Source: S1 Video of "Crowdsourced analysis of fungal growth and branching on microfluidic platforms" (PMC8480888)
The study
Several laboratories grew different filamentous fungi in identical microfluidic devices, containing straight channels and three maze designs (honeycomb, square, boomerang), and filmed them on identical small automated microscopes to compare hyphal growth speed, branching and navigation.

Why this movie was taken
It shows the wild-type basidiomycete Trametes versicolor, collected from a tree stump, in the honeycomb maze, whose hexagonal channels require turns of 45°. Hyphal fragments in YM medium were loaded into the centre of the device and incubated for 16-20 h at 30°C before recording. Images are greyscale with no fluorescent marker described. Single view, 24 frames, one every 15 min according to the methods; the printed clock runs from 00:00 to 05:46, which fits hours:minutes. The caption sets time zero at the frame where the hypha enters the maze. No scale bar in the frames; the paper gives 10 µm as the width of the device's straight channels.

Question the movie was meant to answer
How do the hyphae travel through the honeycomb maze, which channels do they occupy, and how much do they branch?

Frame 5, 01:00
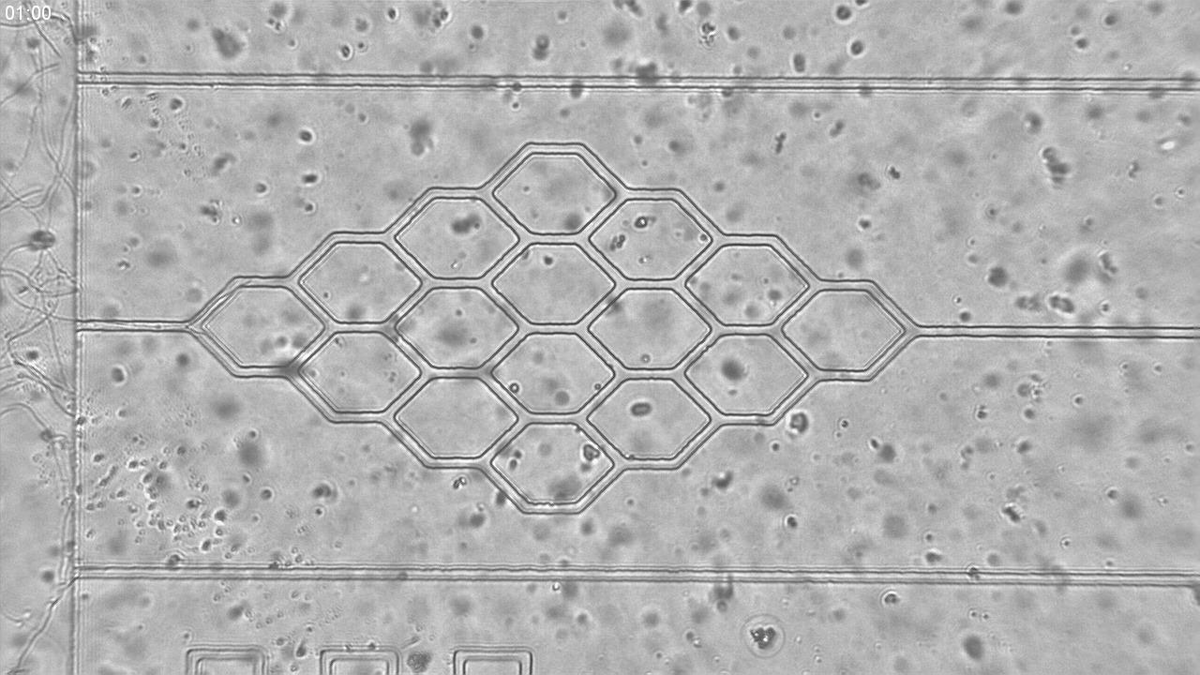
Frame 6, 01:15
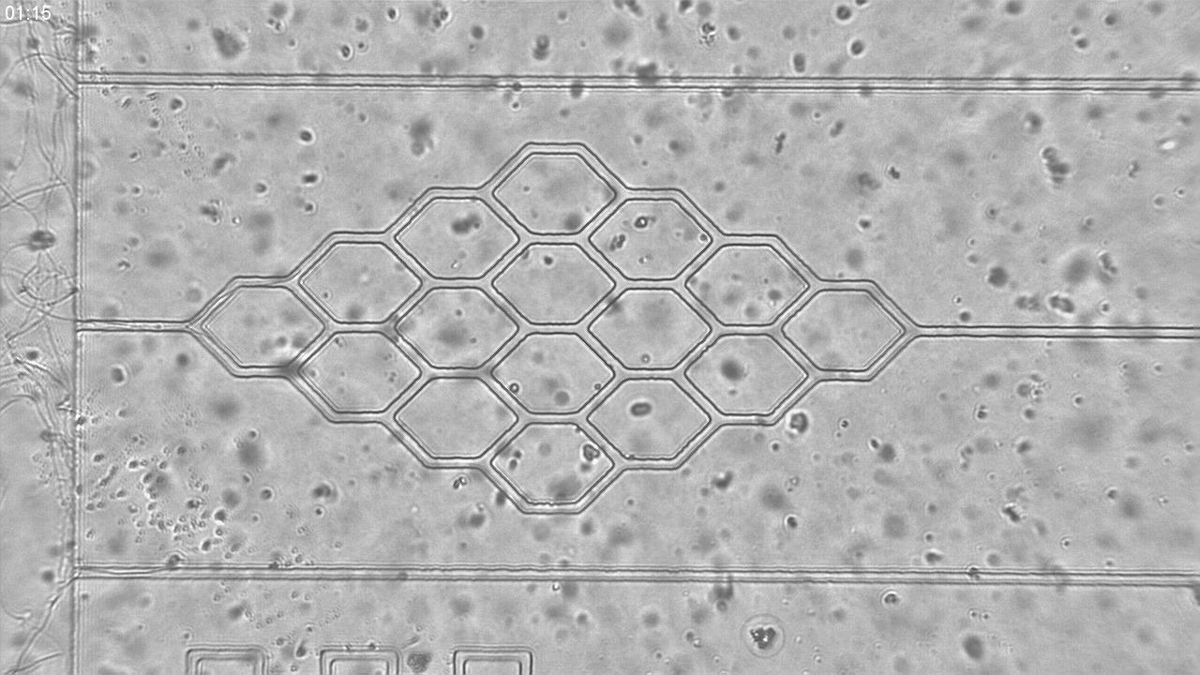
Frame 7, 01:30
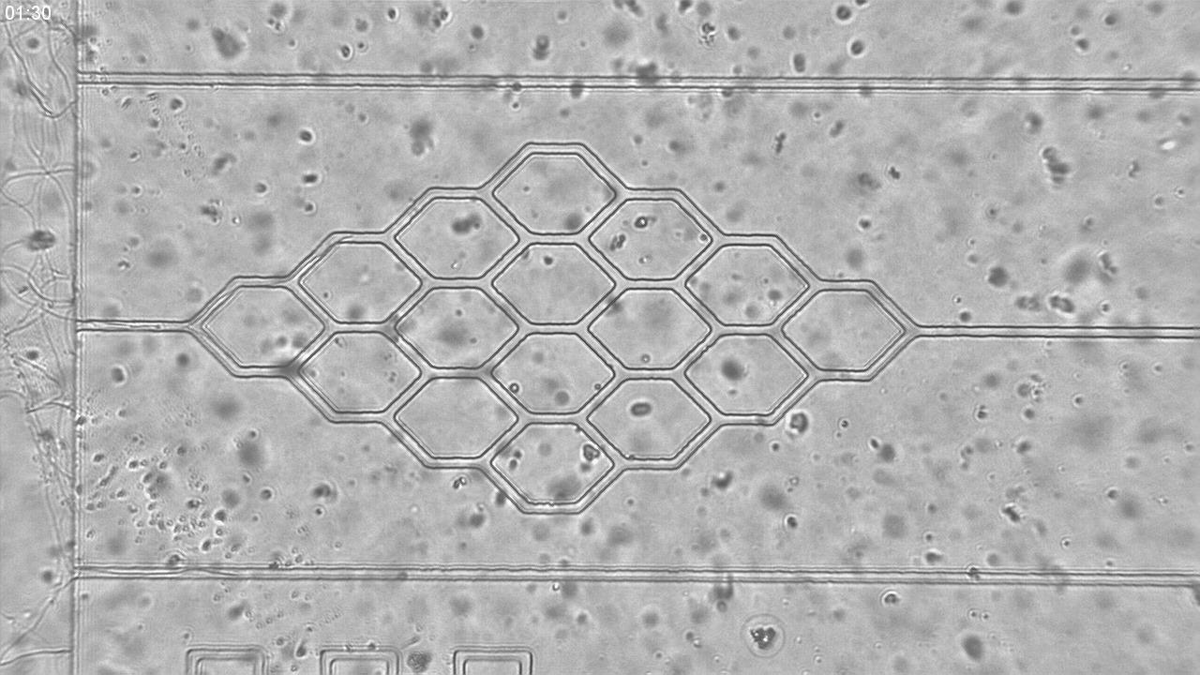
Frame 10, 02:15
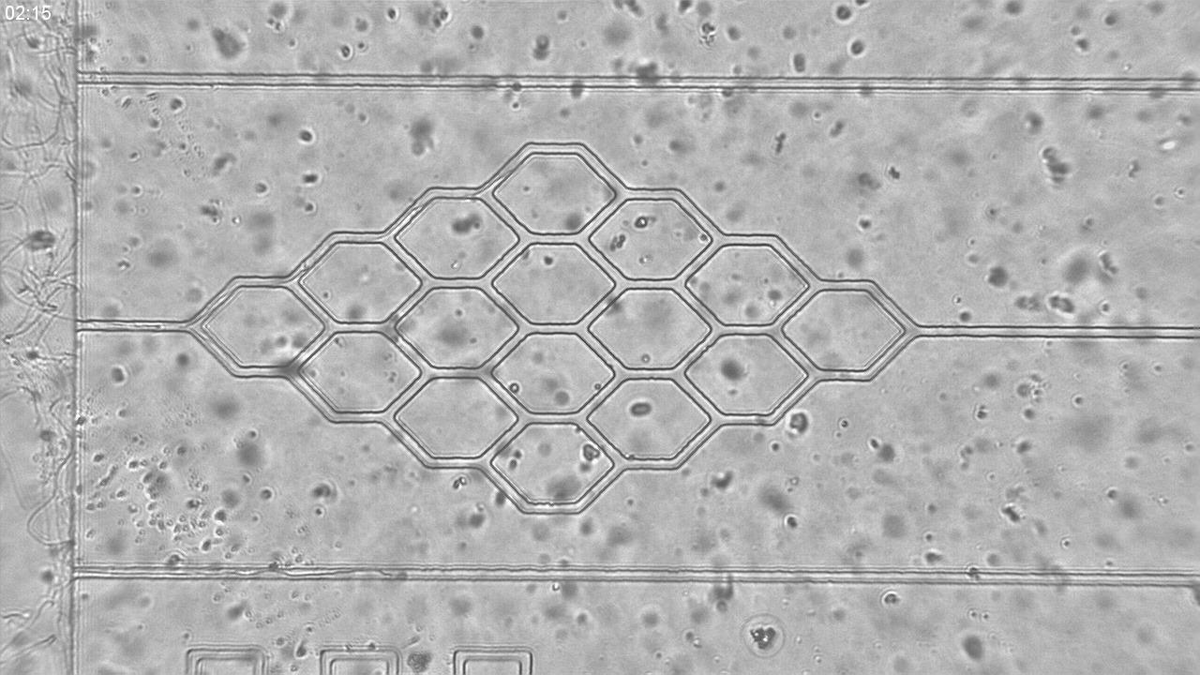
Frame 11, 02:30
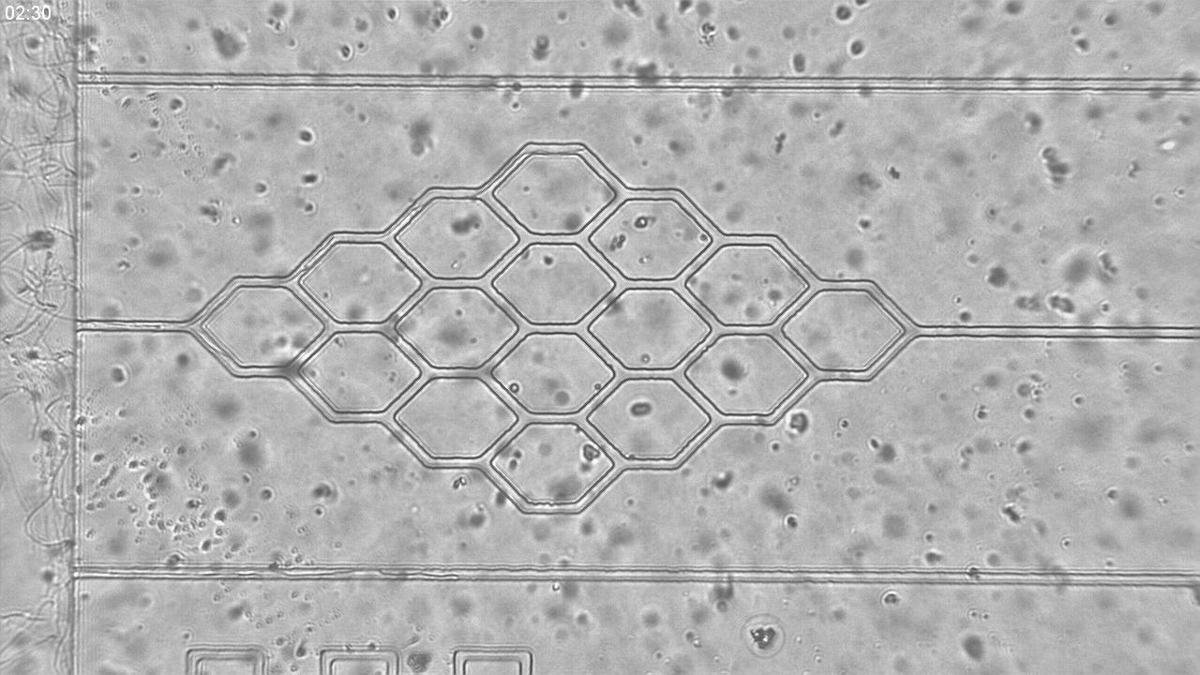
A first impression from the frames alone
Young branch pauses at the outer wall, swings across the channel, then resumes growth. Seen: the second tip bowed toward the outer wall, reached the bend by 01:45 and did not clearly lengthen until 02:30. The tube then ran straighter toward the inner wall, and by 02:45 the tip had cleared the bend. Inference: the arrest may be mechanical, with a bowed flexible tube springing free, and the tip kept or rebuilt its growth machinery during about 45 min. The order of events is the unusual part: change of course first, extension afterwards. Alternatives are a biological pause in a new branch, or slow growth hidden against the wall.

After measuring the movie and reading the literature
Stalled fungal branch probably overtaken by second hypha
In one honeycomb maze, a young branch of the fungus Trametes versicolor stopped just before a bend and was not seen to restart; what looked like the branch swinging across the channel and growing on was probably a second hypha that came in about 30 minutes later and grew past it.

This report rests on one branch in one movie, and two things cannot be tested in it: what happened between frames taken 15 minutes apart, and why the branch stopped.

When the leading Trametes versicolor hypha reaches the first fork of the honeycomb it takes the upper arm, and a second branch enters the lower arm by 01:00. The first reader saw this branch stop, swing across the channel and grow on. The stop is real. The tip reaches its last position by 01:45 and moves no more than a pixel until 02:30, short of the bend. Over that time the leader and the straight-channel hypha keep growing, and focus and position are stable. The branch follows the inner wall and curves outward only at its end.

The swing is probably two hyphae read as one. At 02:15 a darker line with its own end has entered from the fork, while the old tip still lies ahead of it. At four of four neighbouring stations the two lines run side by side. I tested whether the second line could be an optical fringe: beside single hyphae elsewhere, fringes lie 4-5 pixels away, whereas these lines are 2-3 pixels apart. At 02:30 the new end and the old stub are still offset sideways. The newcomer then goes round the bend without a hold. Another new line enters the upper arm from the same fork.

Some results go the other way. Nearer the fork, the apparent second line has exactly the fringe spacing, so it is no evidence that the old tube persists there. The old stub is weak and not detected after 02:30. The contour lengths fit a single tube, and a tube of this species does shift bodily in the boomerang maze. I put two hyphae at about 80% and a single relocating tube near 13%. Whether the newcomer is a follower or a fork branch is unknown.

In the boomerang maze, blocked tips also stop and fade before others arrive; in the square maze neither first branch stalls.

The source paper does not report the changeover in what I read. It warns that secondary hyphae can obscure events, traces the lower route as one hypha in Fig 4A, and plots about zero branches here in Fig 5D. Takeover by new tips in basidiomycetes is known, as is cessation of growth at corners. What is left is one further example, and a caution that a replacement can pass for a restart.

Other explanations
1. One tube relocating from its base, then regrowing (first reader): about 13%. For: equal contour lengths; old proximal tube not separately visible in frame 10; one bodily sideways displacement of a tube in the boomerang movie, frames 9-10; Fig 2A shows a sinuous N. crassa hypha in a straight channel. Against: double line at 4 of 4 stations, offset of 2.7 px in frame 11, sharp contrast front advancing without a hold.
2. Newcomer is a branch from the fork or from the base of the stalled branch: included in the best explanation, not distinguishable.
3. Slow hidden growth against the wall: under 5%; the tip is visible and stationary away from the wall.
4. Diffraction fringe mistaken for a second line: true at s = 10-17, rejected at s = 23-26.
5. Drift, focus or repeated frames: rejected for frames 5-12. Colony-wide pause: rejected.

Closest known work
Nearest: PMC8163874 (opened), basidiomycetes in soil chips: sharp angles restrict advance, a new tip takes over as lead, dead-end hyphae remain. Left as new: only a single T. versicolor example in liquid-filled channels in which a later hypha apparently passes beside the stalled tip.
PMC12109565 (opened): side-by-side hyphae lead to corner blockage, branching, buckling and cessation of growth. Differs: other species; here the arrest precedes the second line.
PMC7481688 (opened): hyphae in 10 um channels pause, often with branching, and some stop completely while others continue. Differs: other species, straight channels.
PMC6613077 (opened): N. crassa wall contacts and branching; no matching replacement in passages read.
PMC8092280: abstract only.

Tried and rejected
Drift, focus, colony-wide pause: rejected. Old proximal tube persisting beside the newcomer at s = 10-17: withdrawn, the spacing equals the fringe spacing. Automatic tip tracking of the first branch: failed. Tracing the newcomer through the entry channel: unresolved. Search for a T. versicolor precedent: nothing matching.

